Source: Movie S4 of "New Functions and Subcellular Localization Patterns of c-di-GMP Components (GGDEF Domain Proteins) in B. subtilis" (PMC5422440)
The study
The authors ask which of the three B. subtilis enzymes that make the second messenger c-di-GMP (DgcK, DgcP, DgcW) act with the c-di-GMP receptor YdaK in exopolysaccharide production. They use deletion and overexpression strains, and film fluorescent fusions in living cells.

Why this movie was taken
It is one of a set following YdaK, DgcK and DgcP in exponentially growing cells of strain NCIB3610. Here DgcP carries the yellow fluorescent protein mVenus (mV-YFP) at its C-terminus. The text indicates that the fusion is made from a xylose-inducible promoter at the amyE locus (strain NCIB3610-PB86), imaged about 45 min after adding 0.1% xylose. Single greyscale panel: white is the YFP signal, under continuous 515 nm illumination. Frames are 100 ms apart, 250 in all, played at 15 frames per second. Scale bar 2 µm.

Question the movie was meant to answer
Where in the cell is the DgcP fusion found, and how does its signal behave over time?

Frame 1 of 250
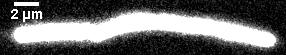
DgcP is one of three diguanylate cyclases in *B. subtilis*: its GGDEF domain, working as a dimer, joins two GTP molecules into c-di-GMP, while the phosphodiesterase PdeH is known to break the messenger down. Unlike DgcK, which is anchored in the membrane by transmembrane segments, DgcP is predicted to be soluble, with GAF-type sensory domains. Its position matters because the receptor YdaK is a membrane protein: a cyclase held beside it could supply c-di-GMP locally, whereas a freely diffusing one would feed a shared cytoplasmic pool. The experiment asks which pattern DgcP-mV-YFP follows.

The induced cells are now loaded with fusion protein. Signal fills a bent filament about 21 µm long from end to end, too long for one typical exponential-phase rod, so it is probably a chain of unseparated sister cells; the kink may mark a junction, although no septum is resolved. The display is saturated, so membrane patches, polar foci and cytosolic protein cannot be told apart, and the filament looks wider than it is. Xylose-driven expression probably exceeds the native level and could itself fill the cytosol. As continuous excitation bleaches mVenus, any less mobile or concentrated DgcP population may emerge from this glare.

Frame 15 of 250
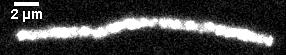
Excitation is bleaching mVenus faster than the cells can replace it, so the steep signal loss over 1.4 s reflects dying fluorophores, not DgcP degradation. The cells have not thinned; the glare around them has receded.

The still-fluorescent DgcP now looks uneven, and the pattern keeps changing. A dim stretch in the arm beside the kink at 1.2 s has largely refilled 0.2 s later, while new gaps open in the other arm. Bleached molecules do not recover that fast, so fluorescent DgcP has probably moved in by diffusion, as expected of a soluble cyclase. With fewer emitters left, chance crowding could create such clumps, so they need not be assemblies. Neither pole holds a clearly stable focus, but brief membrane binding remains possible.

Narrow notches recur near the kink and mid-filament, roughly 5–6 µm apart. They may be septa, which would support the chain interpretation, although no membrane marker confirms it.

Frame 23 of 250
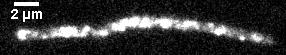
DgcP's fluorescent pool keeps shrinking as mVenus bleaches, and the remaining signal breaks into patches that rearrange almost every 100 ms. Near the fading end, a patch about 2 µm long at 2.1 s has largely gone by 2.2 s, while a dimmer one appears beyond it, nearer the tip. Such rapid reshuffling is hard to reconcile with lasting assemblies and fits mobile, mostly cytosolic DgcP. It does not prove diffusion, though: yellow fluorescent proteins are known to blink, so the refilling I earlier attributed to protein moving in could partly be fluorophores returning from dark states.

The opposite pole looks different, staying bright in nearly every frame as its surroundings dim. DgcP may be retained there, but a chance excess remains possible until the signal thins further.

Averaged over 1.5–2.2 s, DgcP signal dips at three places: beside the kink, at mid-filament, and just under 5 µm from the fading tip. Each dip is roughly a quarter to two fifths below its flanks, and single-frame gaps shift around them. Dips that survive averaging under a restless pattern are what septa would leave, so a chain of four cells is likely.

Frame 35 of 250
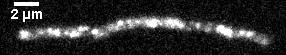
DgcP does not hold a fixed position at the pole I singled out earlier. Its signal there is compact at 2.2 s, spreads about 2 µm inward by 2.6 s, leaves the tip itself dim at 3.0 s, then is compact again at 3.2 and 3.4 s. That weakens my suggestion of retention: a stable polar assembly should not empty and refill within 0.2 s. Repeated brief binding remains possible, but mobile DgcP passing through the pole, with mVenus blinking adding to the flicker, explains it as well. The opposite pole also brightens and fades.

In single-molecule tracking of DgcP-mVenus at its native level, even the mobile fraction moved at only about 0.6 µm²/s (PMC7064775), or roughly a third of a micrometre along the cell in 100 ms. If that holds here, patches that seem to jump 1–2 µm between frames are more probably different molecules lighting up than one group travelling.

Near mid-filament, the signal repeatedly breaks at nearly the same place, and at 2.8 s it drops abruptly from bright to dim there. Such a step would be expected if a completed septum stopped DgcP mixing between sister cells. Overall bleaching now looks slower than at the start.

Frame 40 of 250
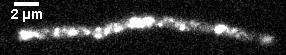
Part of the DgcP pool now looks less mobile than I had argued. Through all six frames (3.4–3.9 s), signal stays concentrated at the brighter pole, beside the kink, and in a patch about 4 µm from the dimmer end; these change shape and brightness but shift only a few tenths of a micrometre. Chance crowding of freely diffusing protein should not keep rebuilding the same spots, so some DgcP may be slowed there, perhaps by brief binding to a membrane partner, though half a second is too short to call them stable assemblies.

Elsewhere DgcP still redistributes quickly. Between the kink and mid-filament, separate patches merge into a stretch about 2.5 µm long by 3.8 s, part again, then concentrate toward mid-filament by 3.9 s. That bright stretch ends abruptly at the same mid-filament position while the neighbour stays dimmer, further support for a septum confining a mobile pool. Little net bleaching is evident.

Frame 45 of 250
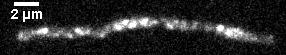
DgcP loses two of its three apparent resting sites, so my earlier case for slowed protein at the brighter pole and beside the kink looks too strong. That pole dims within 0.2 s, is faint at 4.2 s, partly recovers at 4.3 s and fades again, while signal near the kink rises and falls. Only the patch about 4 µm from the opposite end persists, now for about 1 s, although it changes shape and splits at 4.3 s. Transient binding there is still plausible.

In the terminal stretch beyond it, two foci hold nearly still at 4.1–4.2 s, then give way to a band about 2 µm long nearer the persistent patch. By 4.4 s the tip is dim. DgcP probably alternates between brief pauses and fast cytosolic diffusion, though blinking could mimic both.

Near mid-filament, a bright patch lasts until 4.3 s, then spreads away from the putative septum without obviously crossing it.

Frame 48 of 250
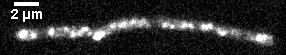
DgcP now concentrates at three probable cell ends, hinting at brief polar capture from its mobile pool. In the terminal cell, the long-lived patch weakens from 4.5 s and is only a small spot at 4.7 s, while the outer tip goes from dim to bright by 4.6 s. Some fluorescence lies midway at 4.5 s, so DgcP could have diffused across, but so rapid a shift probably also needs local trapping or mVenus leaving dark states. The opposite pole brightens more gradually, and a focus beside the kink stays put at 4.6–4.7 s. None has lasted long enough to show stable binding.

Three narrow gaps, beside the kink, at mid-filament and just inside the fading patch, keep their places through 4.5–4.7 s, and averaged signal falls to about half of its flanks at each. The filament therefore very probably contains four cells of about 4.5–6 µm, and the fading patch lies at the inner pole of the terminal cell. The mid-filament gap partly fills at 4.6 s, as glow from DgcP close on either side of a thin septum could do.

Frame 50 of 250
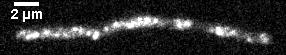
DgcP leaves all three cell ends I took for possible capture sites, so any hold there is brief or weak. The pole at the kinked arm's end and the focus beside the kink both dim sharply between 4.7 and 4.8 s. By 4.9 s a patch lies nearly 1 µm inward of that pole and a smaller focus has returned at the kink; the opposite pole fades more gradually. Losses this fast in one frame fit mobile protein and blinking mVenus better than bleaching.

In the cell between the kink and mid-filament, the pool builds up toward mid-filament by 4.9 s and fills the place that was dark at 4.7 s. That dark gap was therefore probably a temporarily empty cell end, with the septum just beyond it, where signal still drops sharply.

About 4 µm from the far tip, the long-lived patch spreads, then brightens again, so repeated transient binding remains plausible there.

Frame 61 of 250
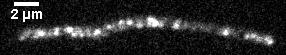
DgcP keeps redistributing, but it also keeps returning to the site about 4 µm from the far tip. That patch, fading at 4.7 s, is visible again in the frames from 4.9 to 6.0 s, widening at 5.8 s and tightening within about half a micrometre of its earlier place. The site lies at the inner pole of the terminal cell, just beyond a fixed gap. Recurrence over roughly 2.5 s favours repeated capture of DgcP at this pole, perhaps by a membrane partner, over chance alone, though the partner is unknown.

Elsewhere the pool stays fluid. In the kinked arm, two large patches at 5.3 s become several small foci at 5.4 s, regroup by 5.6 s, and by 5.8 s signal concentrates nearer the kink. The smallest foci may be only a few emitters, with blinking contributing.

The three gaps between cells persist even as DgcP brightens beside them. The kink gap is shallow at 5.6 s but still dimmer than both sides; at 5.8 s the mid-filament gap stays dark with bright DgcP close on each side, and so does the gap beside the recurrent patch at 5.3–5.4 s. Closed septa between four sister cells remain the best explanation.

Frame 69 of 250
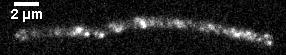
DgcP's mobile pool keeps its patches only briefly, even where they looked most persistent. Near mid-filament, a large patch stays bright from 6.0 to 6.4 s, is almost gone at 6.5 s, re-forms as smaller foci by 6.7 s, and at 6.8 s its brightest part lies nearly 1 µm closer to the kink. Bleaching could not explain this return; diffusion of loosely held protein, with mVenus blinking adding to it, probably does.

The recurrent site about 4 µm from the far tip brightens and spreads toward that tip at 6.3–6.4 s, then breaks up. By 6.7–6.8 s most nearby signal lies in the last 3 µm, so the binding I favoured there must be weak or reflect repeated chance crowding. The dark stretch on its tipward side fills at 6.3–6.4 s and reappears elsewhere, so it is a DgcP-poor part of the terminal cell rather than a cell boundary.

Beside the kink, averaged signal over 6.1–6.8 s falls to about two fifths of its flanks, in keeping with a septum. The abrupt edge seen at 6.7 s lies nearly 1 µm inside the next cell, so it is more likely the end of a short-lived patch.

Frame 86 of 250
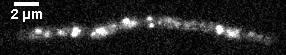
DgcP returns to the site about 4 µm from the far tip, at the inner pole of the terminal cell, so my last note dismissed binding there too readily. Signal is weak there at 7.1 s, strong at 7.4 and 7.6 s, shifted about 1 µm tipward at 7.9 s, then back at 8.2 and 8.5 s. Its edge facing mid-filament is abrupt, especially at 8.2 s, and coincides with one of the fixed gaps, as expected where a septum stops DgcP. Weak membrane capture would look similar, and the two could act together.

In the kinked arm, the pool resolves into foci roughly 1 µm apart at 7.1–7.4 s, then disperses and regroups. DgcP at the two cell ends meeting at the kink varies separately: the arm's end is bright and the neighbouring pole dark at 8.2 s, and the reverse holds at 8.5 s. This moves the edge of the dark stretch by about half a micrometre, while the averaged dip stays put.

At 8.5 s, two foci lie across the cell width near mid-filament, perhaps DgcP briefly touching opposite membrane sides, though a few blinking mVenus emitters could produce this. Little net bleaching is apparent.

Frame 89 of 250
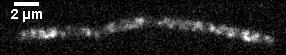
Part of the DgcP pool pauses near mid-filament for a few tenths of a second while the rest spreads out. The two foci across the cell width barely shift from 8.5 to 8.6 s; one is lost by 8.7 s and the other by 8.8 s, leaving that place dark. Freely diffusing protein would not be expected to hold two spots that steadily, so brief capture is plausible, perhaps at the membrane or at a division site. Their loss could be release, blinking or bleaching of a few mVenus molecules.

Beside the kink, a large patch moves about 0.6 µm toward mid-filament by 8.7 s, then spreads and dims. Slowed protein or uneven turnover of emitters could produce this shift; it need not be directed transport.

DgcP also leaves the recurrent site: bright at 8.5 s, it is mottled by 8.7 s, and by 8.8 s the strongest signal in that region lies about 2 µm from the far tip. Any retention there is still short-lived.

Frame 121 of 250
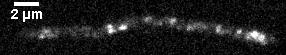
DgcP now looks like a mixture of mobile protein and molecules that pause. Compact foci of about half a micrometre stand out from dimmer signal at 9.3 and 10.4 s. One, in the cell between the kink and mid-filament, is present in every frame from 9.6 to 10.5 s while wandering only about 0.4 µm; another stays at the inner pole of the terminal cell until 9.8 s. Freely diffusing protein should not stay so confined, so binding to a slower structure is likely. Single-molecule tracking at native levels found about two thirds of DgcP slow, much of it beside the membrane, and less of it slow without the c-di-GMP receptor DgrA (PMC7064775). DgrA is thus a plausible partner, though neither it nor the membrane is marked here.

In the third cell, between mid-filament and the terminal cell, a focus also reappears near midcell. The terminal pool dims by 9.3 s, brightens at 10.4 s, thins, then gathers within 2 µm of the tip by 12.0 s, which fits exchange plus mVenus blinking.

The three gaps between cells persist in the averaged signal. The abrupt edge in the cell beside the kink at 12.0 s lies more than 1 µm from that gap, so it marks a patch end rather than a septum.

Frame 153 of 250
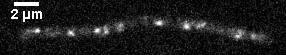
DgcP keeps exchanging along each cell, but some of it now pauses long enough to follow. The dense patch in the last 2 µm before the far tip has thinned by 12.5 s, the strongest signal there lies about 3 µm from the tip at 13.1 s, and by 14.7 s only a faint haze remains. A focus holds at the terminal cell's inner pole from 12.3 to 13.1 s, and one in the third cell, between mid-filament and the terminal cell, persists from 13.6 to 14.7 s while creeping about 0.7 µm. So slow a shift suits DgcP bound to something that itself moves little. The inner pole is nearly dark at 15.2 s, when about ten foci are scattered from end to end.

One position stands out: a focus near the middle of the third cell, close to its edge, appears in well over half of the frames. Repeated capture at one place explains this better than chance, though what lies there is unmarked.

Compact foci reappear on both sides of the kink from 13.6 to 15.2 s, and at 14.7 s one borders the much dimmer arm. With the gap there still fixed, a septum limiting exchange is the likelier reason; capture at young cell poles could add to it.

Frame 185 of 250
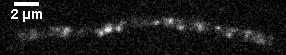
DgcP pauses for more than a second at several places while its dim pool keeps flickering. In the cell between the kink and mid-filament, a bright focus lasts in every frame from 16.6 to 18.1 s, staying within about 0.6 µm. Near the middle of the third cell, beyond mid-filament, a focus close to the cell edge is present in every frame from 16.9 to 18.3 s within about 0.2 µm. Freely diffusing DgcP could not hold so still, so it is probably anchored, perhaps to the membrane or to a division site forming at midcell, neither of which is marked. Emitters may be replaced during this time, so this need not be one molecule.

In the outer half of the third cell, DgcP forms a diffuse band at 15.7 s, gathers into a bright patch across the cell width at 16.3 s, keeps a focus there until about 17.1 s and has largely left by 17.3 s. At the terminal cell's inner pole, a focus is held from 17.2 to 18.0 s and again around 18.4 s, which favours repeated capture. A focus just beyond mid-filament, seen at several times from 15.2 to 16.8 s, is lost by 17.3 s.

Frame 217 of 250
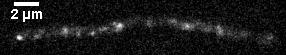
DgcP holds near two cell poles for over a second each. Near the far tip, a focus can be followed from 18.3 to 19.9 s as it moves about 0.6 µm inward and back, which suggests slow movement of bound DgcP. At the pole beside the kink, signal is raised in every frame from 19.4 to 20.7 s, forming a patch across the cell width at 20.5 s and returning at 21.1 s. By 21.6 s it is gone, and the brightest signal lies about 1.6 µm away in the same cell; dimming here and brightening there does not show that DgcP travelled between them. The near-midcell site in the third cell, beyond mid-filament, is occupied in about two thirds of the frames, so it remains the most constant DgcP station.

The terminal cell's inner pole is visited repeatedly: it empties by 18.9 s, is occupied at 19.5 and 20.0 s, loses its focus, and has one again at 21.6 s. A compact focus likewise marks the kinked arm's pole at 20.5 s, is replaced by a dimmer one about half a micrometre inward, and is bright again at 21.6 s. Brief polar capture could do this; mVenus blinking could mimic it.

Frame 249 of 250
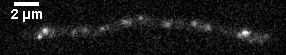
DgcP continues to mix mobile protein with pauses that shift from place to place. By 22.1 s four bright foci lie within about 2.3 µm around the kink, one at the end of the kinked arm and three in the neighbouring cell, while the rest of the arm stays dim. New synthesis could not supply this in half a second, so molecules probably collected on each side or mVenus left dark states; nothing shows DgcP crossing the gap between the cells. A focus at the neighbour's kink pole lasts through every frame from 22.0 to 23.0 s within about 0.4 µm, then comes and goes, as capture followed by release or bleaching would predict. The kinked arm's pole flickers, and by 24.8 s two foci lie about 2 µm inward instead.

The near-midcell site of the third cell, beyond mid-filament, holds a focus from 22.4 to 23.2 s and is then mostly empty, and DgcP largely avoids the terminal cell's inner pole, clustering 2–3 µm from the tip. No site keeps DgcP throughout. This fits a cyclase with a cytosolic pool and contacts lasting up to about a second. Whether it feeds a shared or a local c-di-GMP pool cannot be judged, as neither c-di-GMP nor a receptor is visible.

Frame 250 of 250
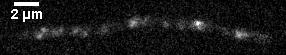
DgcP both pauses and redistributes within this last 100 ms, so the movie ends with the same mixed behaviour. In the kinked arm, the pair of foci about 2 µm from the pole stays nearly in place but dims, consistent with brief capture, while weaker patches appear farther inward. Near the far tip, the brightest focus becomes a dimmer patch centred about 0.5 µm farther inward; release and diffusion, or one set of mVenus emitters going dark as another lights up, would look the same.

Between mid-filament and that patch, two foci about 1 µm apart give way to one brighter focus lying between them. DgcP could have converged there, but chance crowding or blinking is as likely, and one frame cannot establish assembly. The evidence favours a soluble cyclase whose cytosolic pool makes contacts lasting from a tenth of a second to more than a second. What it touches is not visible; the receptor DgrA, which binds DgcP in vitro and slows it in living cells (PMC7064775), is the best-supported candidate.

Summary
DgcP is one of three *B. subtilis* cyclases that make c-di-GMP from two GTP. It is predicted to be soluble, so it could supply a shared cytoplasmic pool or, by stopping beside a receptor, a local one. Xylose-induced DgcP-mV-YFP fills a filament about 21 µm long, but the display is saturated at 0 s and hides its distribution. Continuous excitation bleaches mVenus, steeply at first, then ever more slowly: about three quarters of the signal left at 3 s is gone by 25 s. Three gaps keep their places from 1.5 s to the end, so the filament is a chain of four cells of about 4.5–6 µm. Within each, patches form and vanish, most of the pattern changing within 100–200 ms. As the pool thins, compact foci stand out, about ten at 15.2 s, and a minority stay for 1–1.7 s, as in two cells at 16.6–18.3 s. One site near the middle of the third cell, counting from the kinked arm, is reoccupied from about 9 to 23 s. At 24.9 s DgcP is still scattered and shifting.

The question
The movie answers this largely. DgcP-mV-YFP is found throughout all four cells, poles included. Its averaged signal fills the cell width and shows no bright rim or septal band, unlike YdaK and DgcK in the companion movies. On top of this pool it forms foci, mostly brief, a few lasting more than a second. Frames 15–61 show the thinning pool, frames 167–184 the longest stops, and frames 249–250 the pattern persisting. A soluble enzyme with a cytosolic pool and transient contacts fits best. Flicker alone does not prove free diffusion, because membrane-bound DgcK and YdaK flicker as fast in the companion movies; blinking and bleaching contribute. Frame 1 is saturated, no membrane marker is present, one induced filament may not represent native DgcP, and the movie cannot show whether DgcP meets YdaK.

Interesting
First, DgcP pauses. Foci persisting at least 0.5 s are several times more frequent than when the frame order is shuffled. Single-molecule tracking found about two thirds of native-level DgcP slow, with membrane-proximal stops that became rarer without the receptor DgrA, which also binds DgcP in vitro (PMC7064775). Contact with DgrA is therefore a good candidate here; confidence is moderate, since induced DgcP may outnumber its partner. Filming this fusion without *dgrA*, with free mVenus as control, would test it.

Second, DgcP returns to one spot near midcell of the third cell, close to the cell edge, in more than half of the frames from 9 to 23 s, against about one in eight at a typical place. A forming division site, a membrane complex or a small aggregate could hold it; confidence that the site is real is high, but its nature is unknown. Two-colour imaging with FtsZ or a flagellar motor protein would show whether it coincides with either.

Third, the fixed gaps imply that sister cells hold separate DgcP pools, and DgcP often gathers at poles beside them, especially at the kink and at the terminal cell's inner end. Confidence in the boundaries is high and in polar capture moderate. A membrane dye plus bleaching one cell would show whether protein crosses.

